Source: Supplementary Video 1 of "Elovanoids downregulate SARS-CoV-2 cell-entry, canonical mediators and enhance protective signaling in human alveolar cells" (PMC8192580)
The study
The authors grow primary human lung alveolar cells (a mixture of type I and type II pneumocytes, ciliated cells and club cells) and test how lipid mediators called elovanoids, and their very-long-chain fatty acid precursors, affect them and their interaction with the virus.

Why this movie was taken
It follows cells exposed to the lipids for a long time. The legend gives 1 µM elovanoid ELV-N32 methyl ester and 1 µM precursor 32:6; it does not say clearly whether both were in the same well. The cells were at confluence when the lipids were added. No virus is mentioned. Bright-field, no fluorescent markers, one field, no labels. One image per hour at the same spot, played at 2 images per second; 76 frames. Impedance was recorded in parallel (not shown). The clock time of the first frame and the scale are not given. The match to this legend rests on file numbering.

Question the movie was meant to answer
How do the cells look and behave during prolonged exposure to these lipids, and does the cell layer change?

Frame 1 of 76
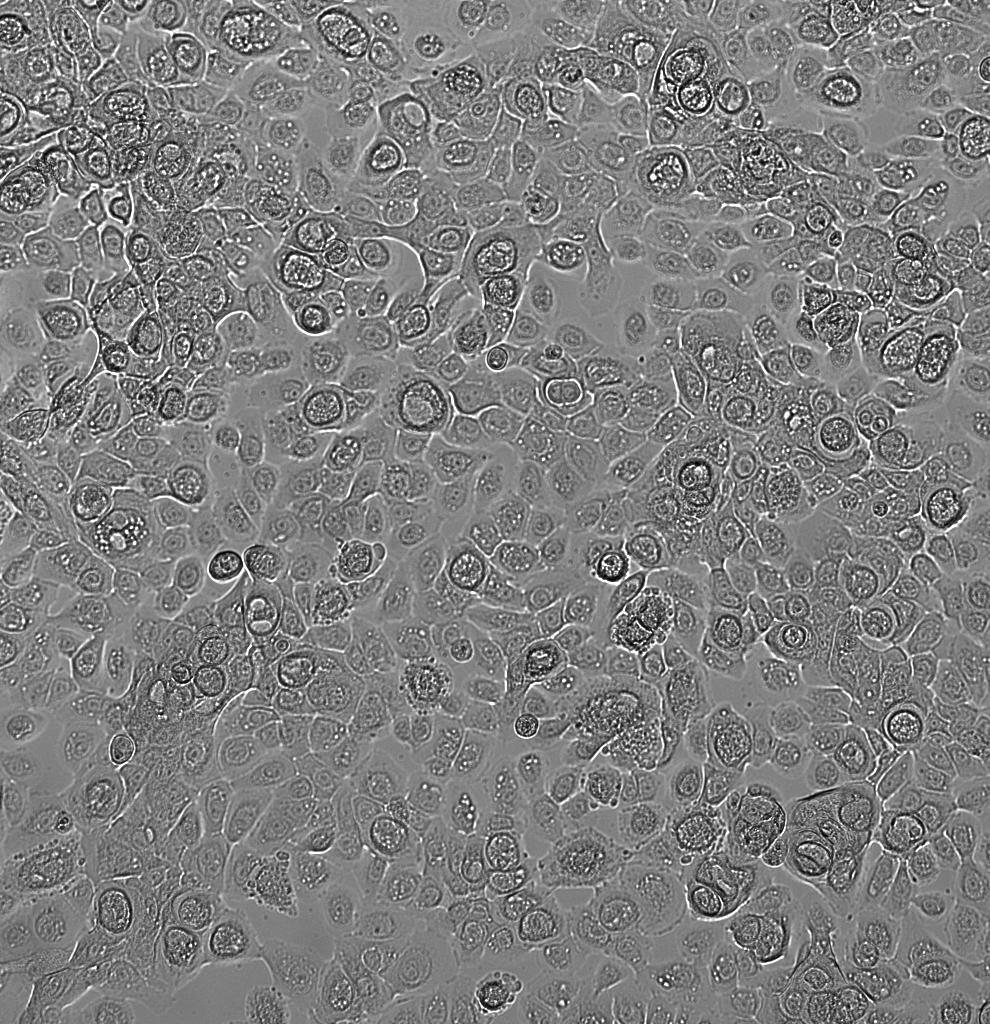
Human alveolar epithelial cells have formed a nearly continuous sheet, and the experiment asks whether they keep it intact under prolonged lipid exposure. In the lung, thin type I cells provide the gas-exchange surface, while type II cells make surfactant, store it in lamellar bodies and can replace type I cells. Club and ciliated cells normally line the airways. Without markers, I can't assign these identities here. The precursor, 32:6, can be converted by cells into elovanoids such as ELV-N32; in retinal pigment epithelium under oxidative stress, both support survival (PMC5509689).

At this point the sheet is attached but uneven. Small polygonal cells meet along shared borders, others are thinly spread, and larger, thicker cells pile into clusters. Several hold refractile vesicles, which could be lamellar bodies, lipid droplets or vacuoles. Despite the stated confluence, openings seem to remain, although very thin lamellae could cover some. Their smooth, inward-curving edges suggest contractile tension.

Roughly ten cells, mostly in the lower half, carry a fringe of small beads, probably membrane blebs, so this surface activity is present from the start. A few round, bright-edged cells are either entering division or detaching. One frame can't show a lipid effect.

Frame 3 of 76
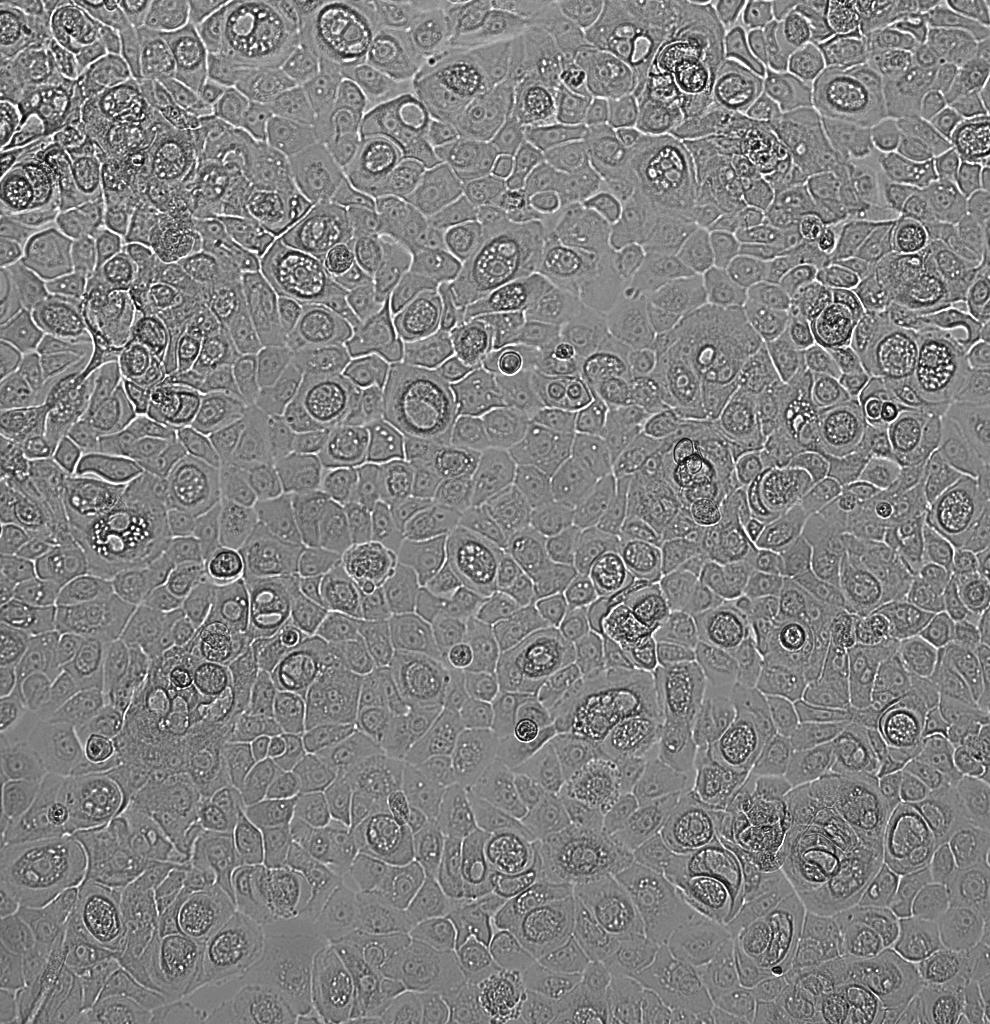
The epithelium is closing its openings by spreading the cells it already has. Across the upper half most of this happens in the first hour: cells beside the former gaps widen and flatten, inward-curving edges disappear, and neighbours meet along straighter polygonal borders. Openings along the lower edge shrink more slowly and are still present, and near the upper right neighbours have pulled apart, leaving a small sharp-edged gap. Two hours is too short for proliferation to fill this much space. Probably actin-driven lamellipodia advanced until cells touched, then cadherin contacts held them as contractility eased.

This looks like recovery from a brief contraction, perhaps caused by medium exchange or cooling. The study's infected cells, for which no lipid is listed, flatten similarly in their first hours, which favours handling over a lipid effect. Thick cells, clusters and large vacuoles remain. Several beaded cells have become smooth, so the beading is reversible in at least some.

The rounded cells are separating into different fates: a two-lobed one now appears as a small adjoining pair, possibly a finished division, another has flattened, and a third has stayed compact for two hours, making ordinary mitosis less likely.

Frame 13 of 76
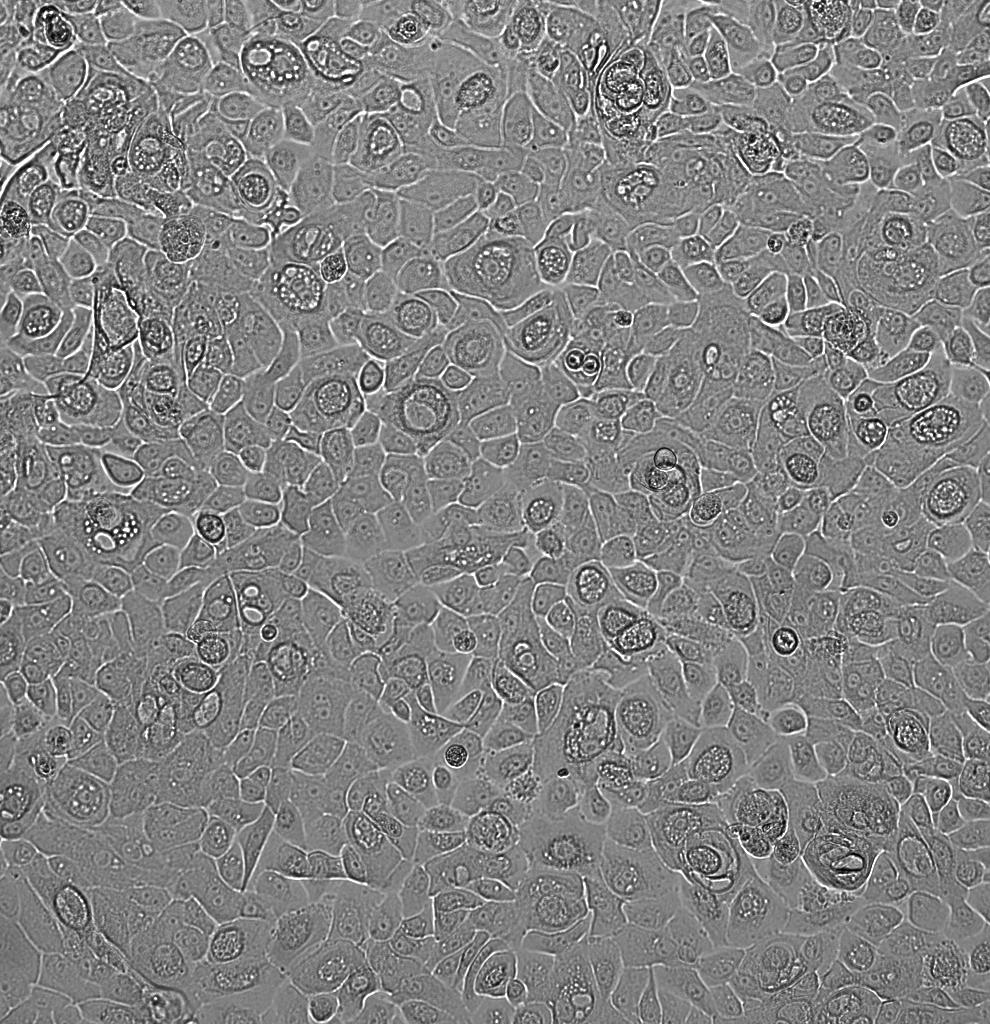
The epithelium finishes closing and then behaves as a covered but fluid sheet: its cells keep their contacts while changing shape and sliding past one another. The smooth area near the lower edge fills mostly within about three hours, and the sharp-edged gap at upper right is covered by about five hours after it appeared; from then on almost no clear space is left. Some central cells have drifted together while a vacuole-filled cell to their left has hardly moved. This probably reflects adhesions and junctions being remodelled as crawling cells pull on neighbours.

Tension remains local. On the left, a dark-rimmed clear patch widens, narrows and partly reopens, so contraction did not resolve everywhere; it could be a small gap or a large vacuole. Nearby, one cell rounds up and is flat again within about two hours, consistent with mitosis, though I can't follow daughters. Other compact cells stay round throughout, making arrested, dying or loosely attached cells likelier. Large vesicle-rich cells and several clusters persist without obvious spread of damage, which argues against acute toxicity but doesn't demonstrate lipid protection.

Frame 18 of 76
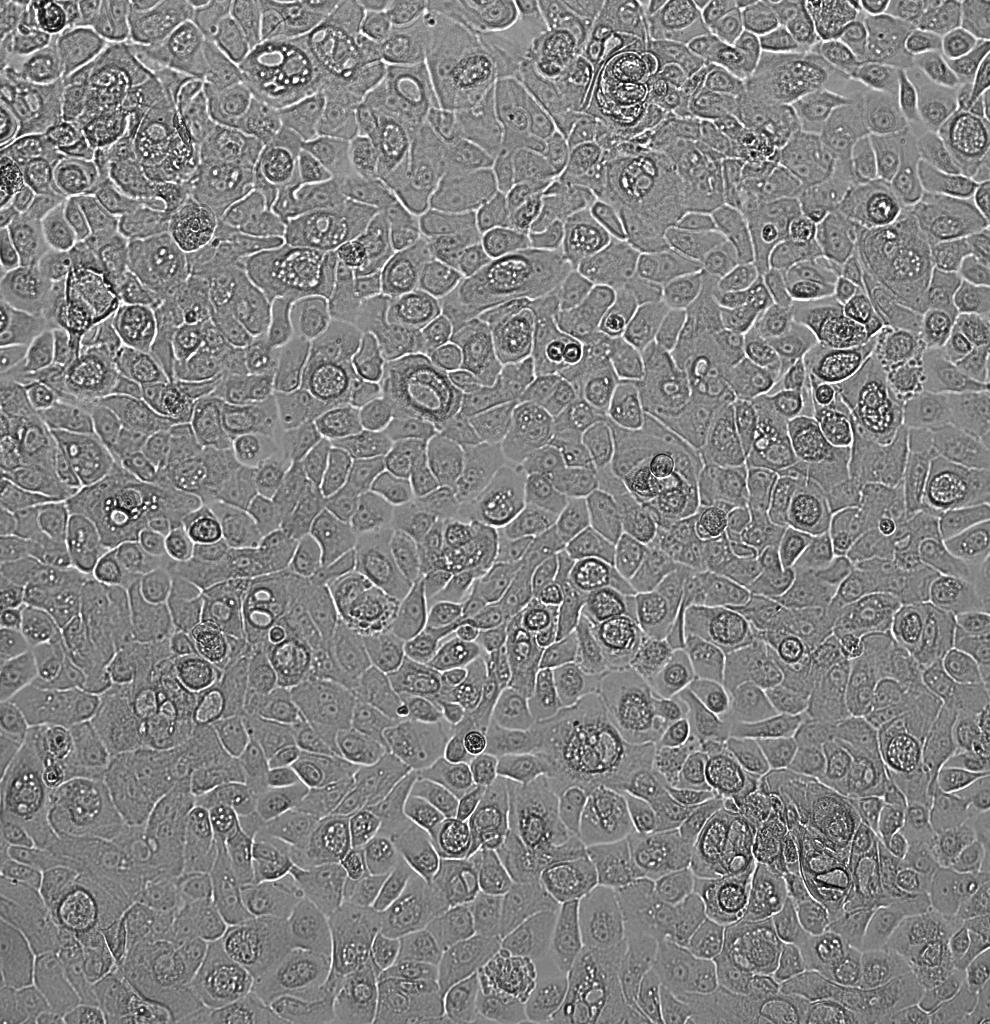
The epithelium is redistributing tension while staying almost fully covered, so individual cells can relax without opening a spreading wound. On the left, the dark strand running from the clear patch to a cell below it disappears around mid-interval. That cell narrows and darkens, then broadens again, as expected if a contractile or adhesive link let go. The patch itself stays compact, while a small spiky gap to its upper right closes under its neighbours. A round, vesicle-rich cell nearby flattens, probably by strengthening its attachment. Smooth patches shift place and could be small gaps or very thin lamellae.

On the right, a beaded cluster of small fragments appears late. It could be a dying cell or debris, but cells with similar beads have been present since the first frame and several became smooth, so ordinary blebbing is as likely. Neighbours stay attached. The lobed cluster at lower right deforms. The compact central pair still hasn't spread, arguing against newly divided, healthy daughters. Without a control, neither loss nor resilience can be assigned to the lipids.

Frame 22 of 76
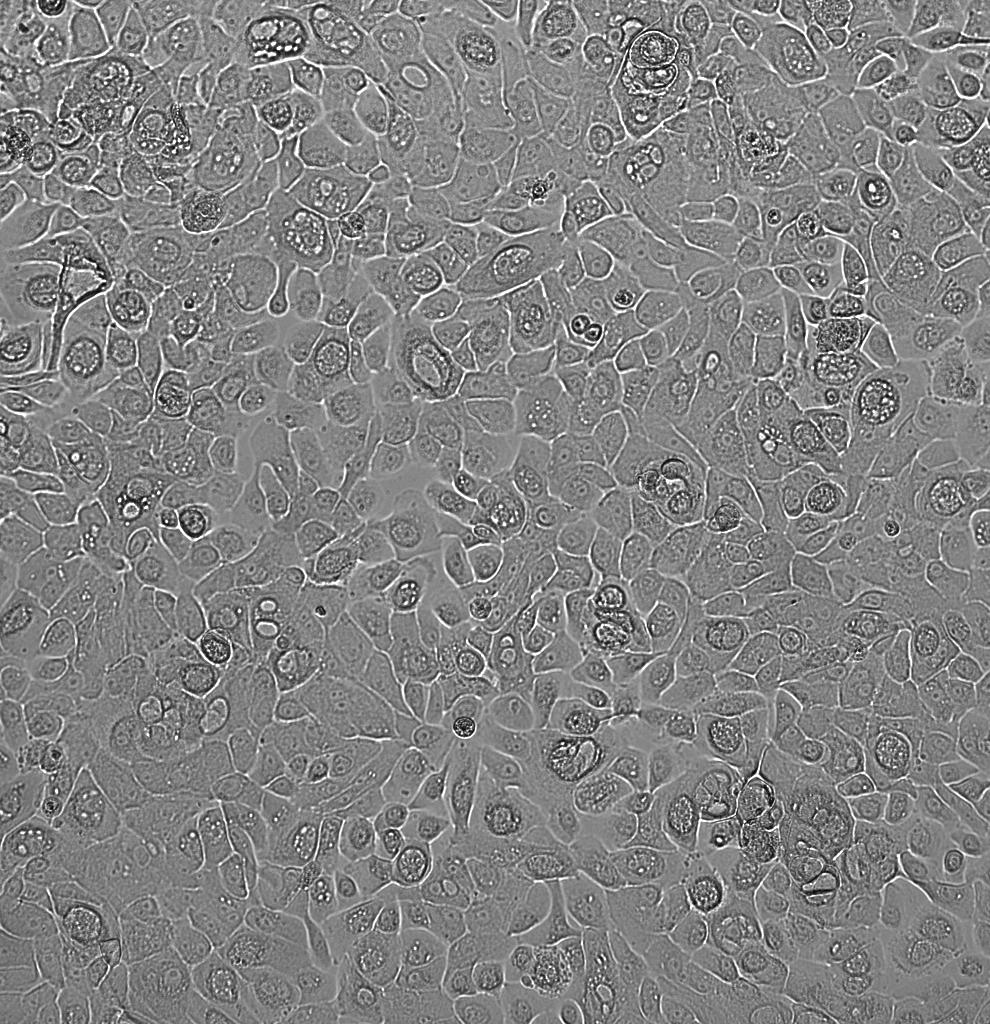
The epithelium is redistributing tension again, with local pulling and loosening but no spreading wound. On the left, cells around the clear patch stay tightly linked for about two hours, then draw it out into taut dark strands reaching a cell below. The link I thought had let go has therefore re-formed or tightened again; actomyosin pulling through surviving adhesions probably explains this. Smooth areas near the centre widen as neighbours draw apart, either exposing gaps or stretching lamellae very thin.

Several vesicle-rich cells develop granular, fringed edges and become smooth again. Below the large vacuolated cell, one does so twice within four hours, suggesting reversible blebbing or membrane ruffling. The beaded cluster on the right has also gone, which fits reversible blebbing too, although detachment is possible. Above centre, a small dark clump with beaded edges is a possible apoptotic cell. The compact central pair still hasn't spread.

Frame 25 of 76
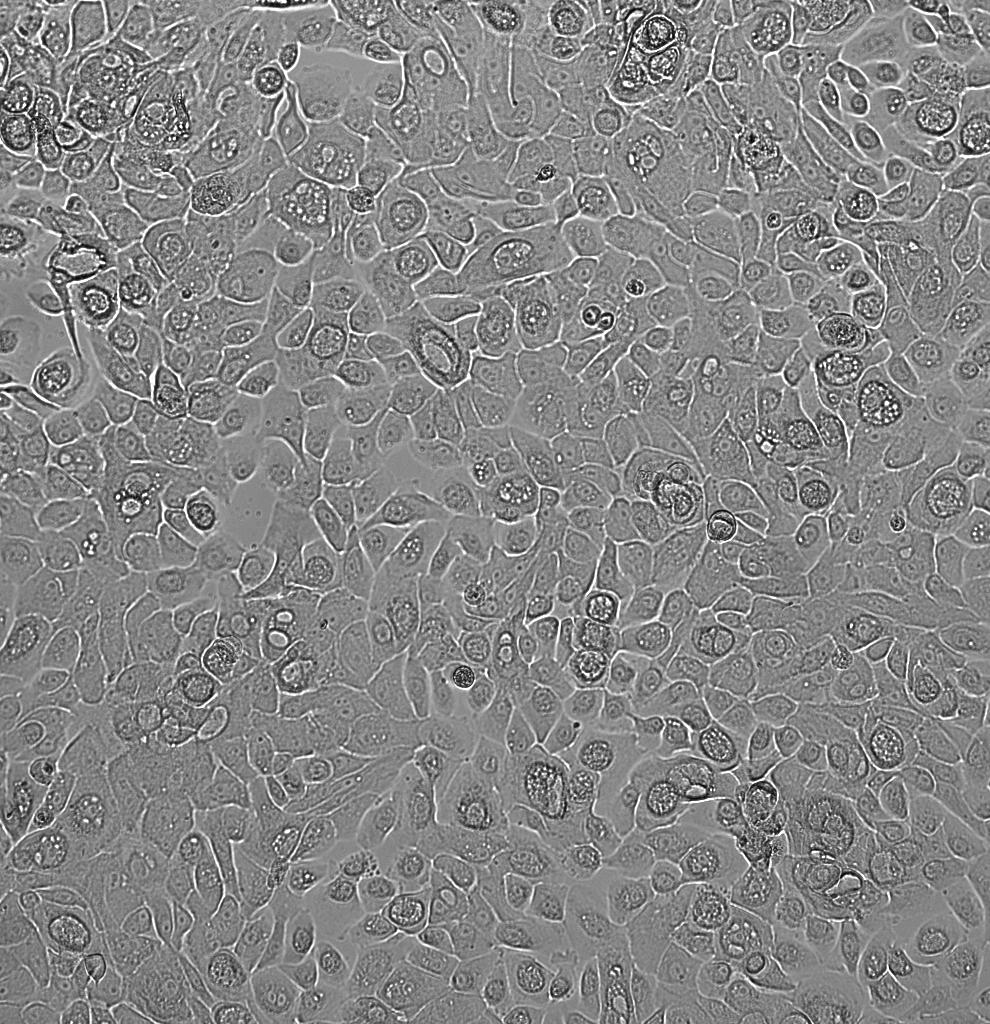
The epithelium is losing tension balance in several places at once, and neighbouring cells are being pulled apart faster than the openings are covered. Near the top, a large vacuole-filled cell retreats out of view, more than the slight overall drift explains, and a smooth area opens behind it, mainly in the last hour. Other clear areas widen left of centre and among the lower-right cells. My reading of local loosening balanced by spreading now looks optimistic, although very thin lamellae could still cover these areas.

At the left patch, the forked strands are reduced to one taut, tapered strand that still points to the cell below, so tension is probably concentrated through a single remaining link. A cell beside it contracts into a rounded, granular-edged body, consistent with actomyosin pulling against weakening adhesions. Failure remains scattered, because most borders persist between these sites. Left of centre, a small round body appears for one frame where a narrow-necked process had been, possibly cell retraction or a shed fragment. The compact central pair still hasn't spread. Nothing here separates a lipid effect from culture ageing.

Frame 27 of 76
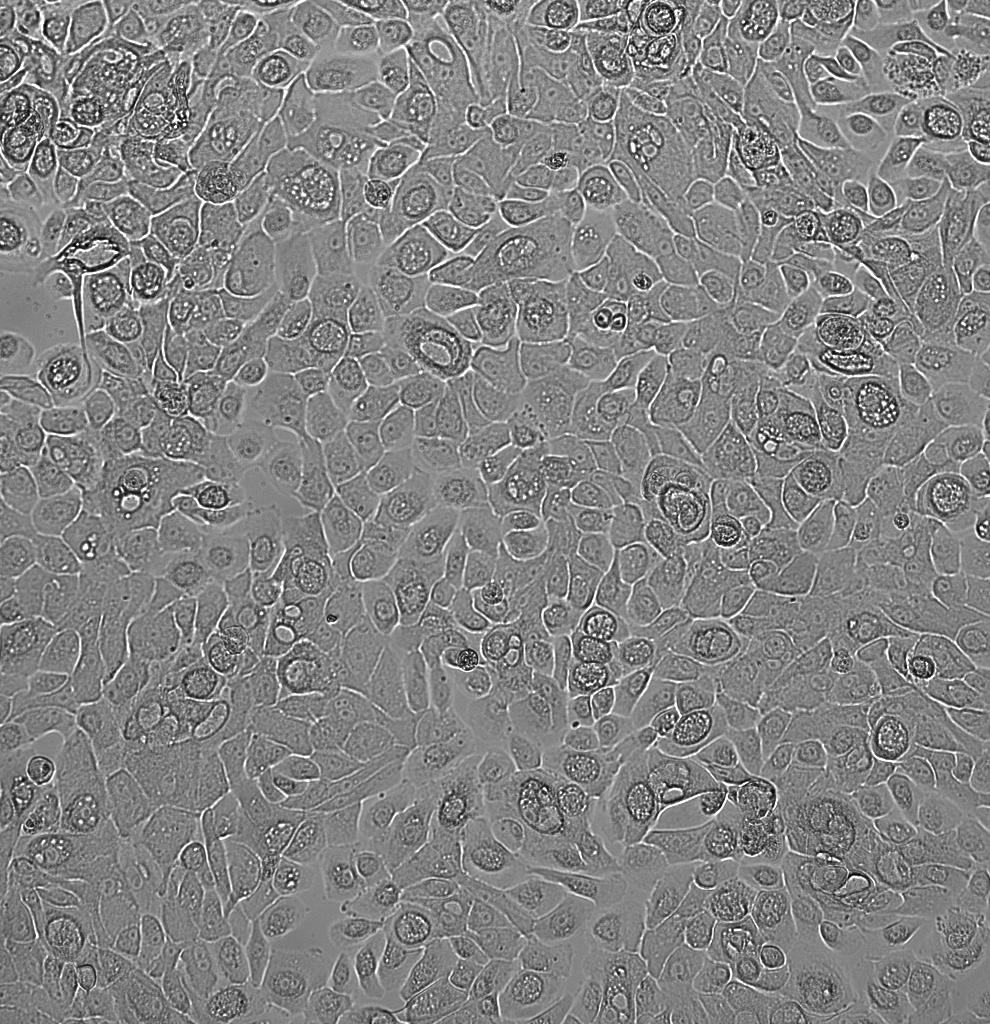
The epithelium regains coverage in some places while new tension appears in others, so the losses I described were not a steady decline. Cells bordering the upper opening occupy much of it again, and spreading cells with thin margins narrow the one left of centre, mainly in the last hour. This fits lamellipodial crawling into freed space, without needing proliferation. At far left, meanwhile, a broad clear area opens beside the strand as cells draw away, and at lower right an opening becomes sharply edged by an inward-curving process, suggesting contraction between anchored neighbours.

Cell-surface changes also turn over quickly. A cell below the left-central opening becomes broad and granular for one frame and is then smooth again, and the fringed cell at the far left has smoothed too. This supports reversible blebbing or ruffling over commitment to death. New granular cells appear at upper and lower right, with outcomes still open.

The tapered strand at left stays straight and still meets the cell below, so it is probably carrying tension across the new opening. The compact central pair remains unspread.

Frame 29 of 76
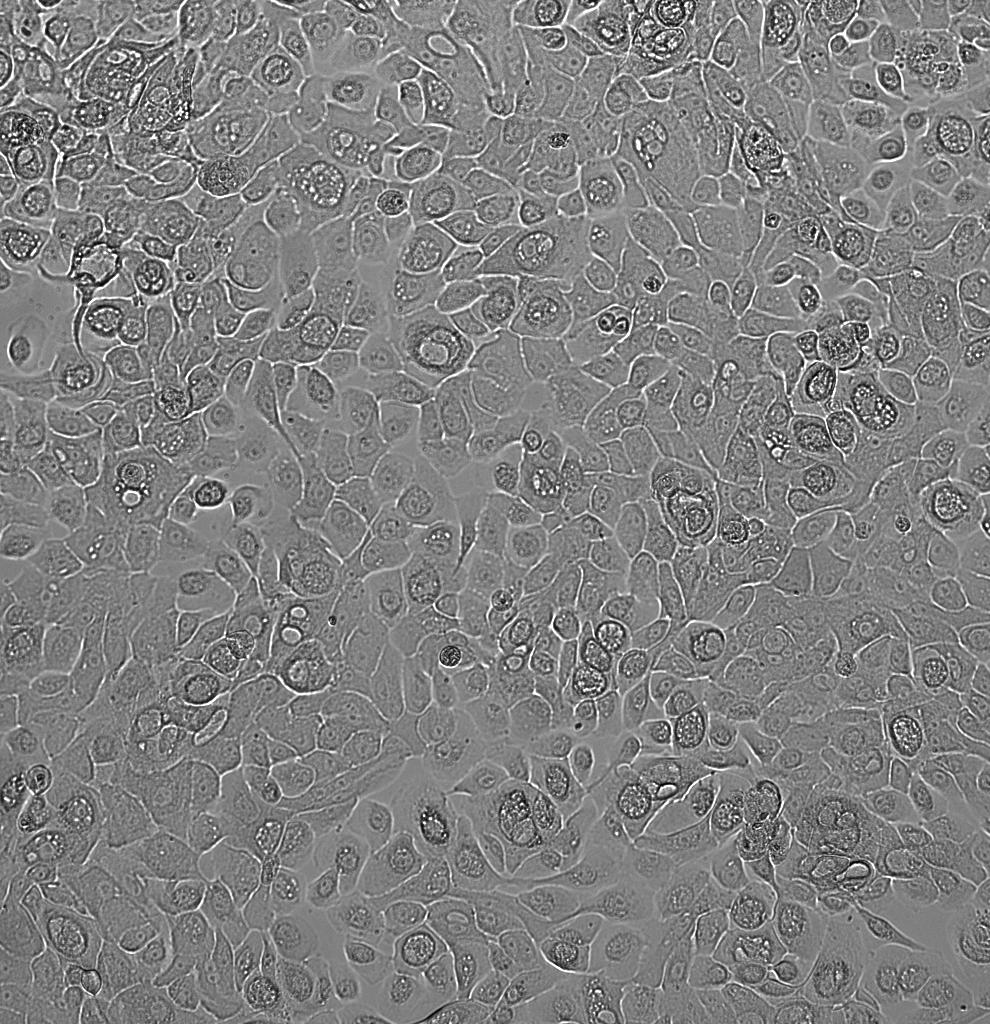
The epithelium keeps trading coverage between sites, with openings closing while new ones form a few cell widths away. At lower right, the arched process thickens and a cell body appears along it within an hour. By the second hour, the opening is smaller and partly occupied, so cell movement and spreading probably followed the contraction I described. Cells also enter the smooth area at lower left. In contrast, a sharp-edged opening appears below the left-central cells, and a nearby cell draws out a long tapered tail, consistent with traction or delayed rear release.

At left, the elongated clear patch becomes compact in the second hour and its strand shortens without visibly breaking, suggesting shifting tension through a surviving attachment.

Below centre, a dark compact cell loses a short spur and stays round over a flatter neighbour. It has been this compact since the first hours and has been carried several of its own diameters across the sheet, so it isn't a fresh rounding event; a loosely attached or dead cell riding on the others is possible, but death isn't established. The central pair remains unspread.

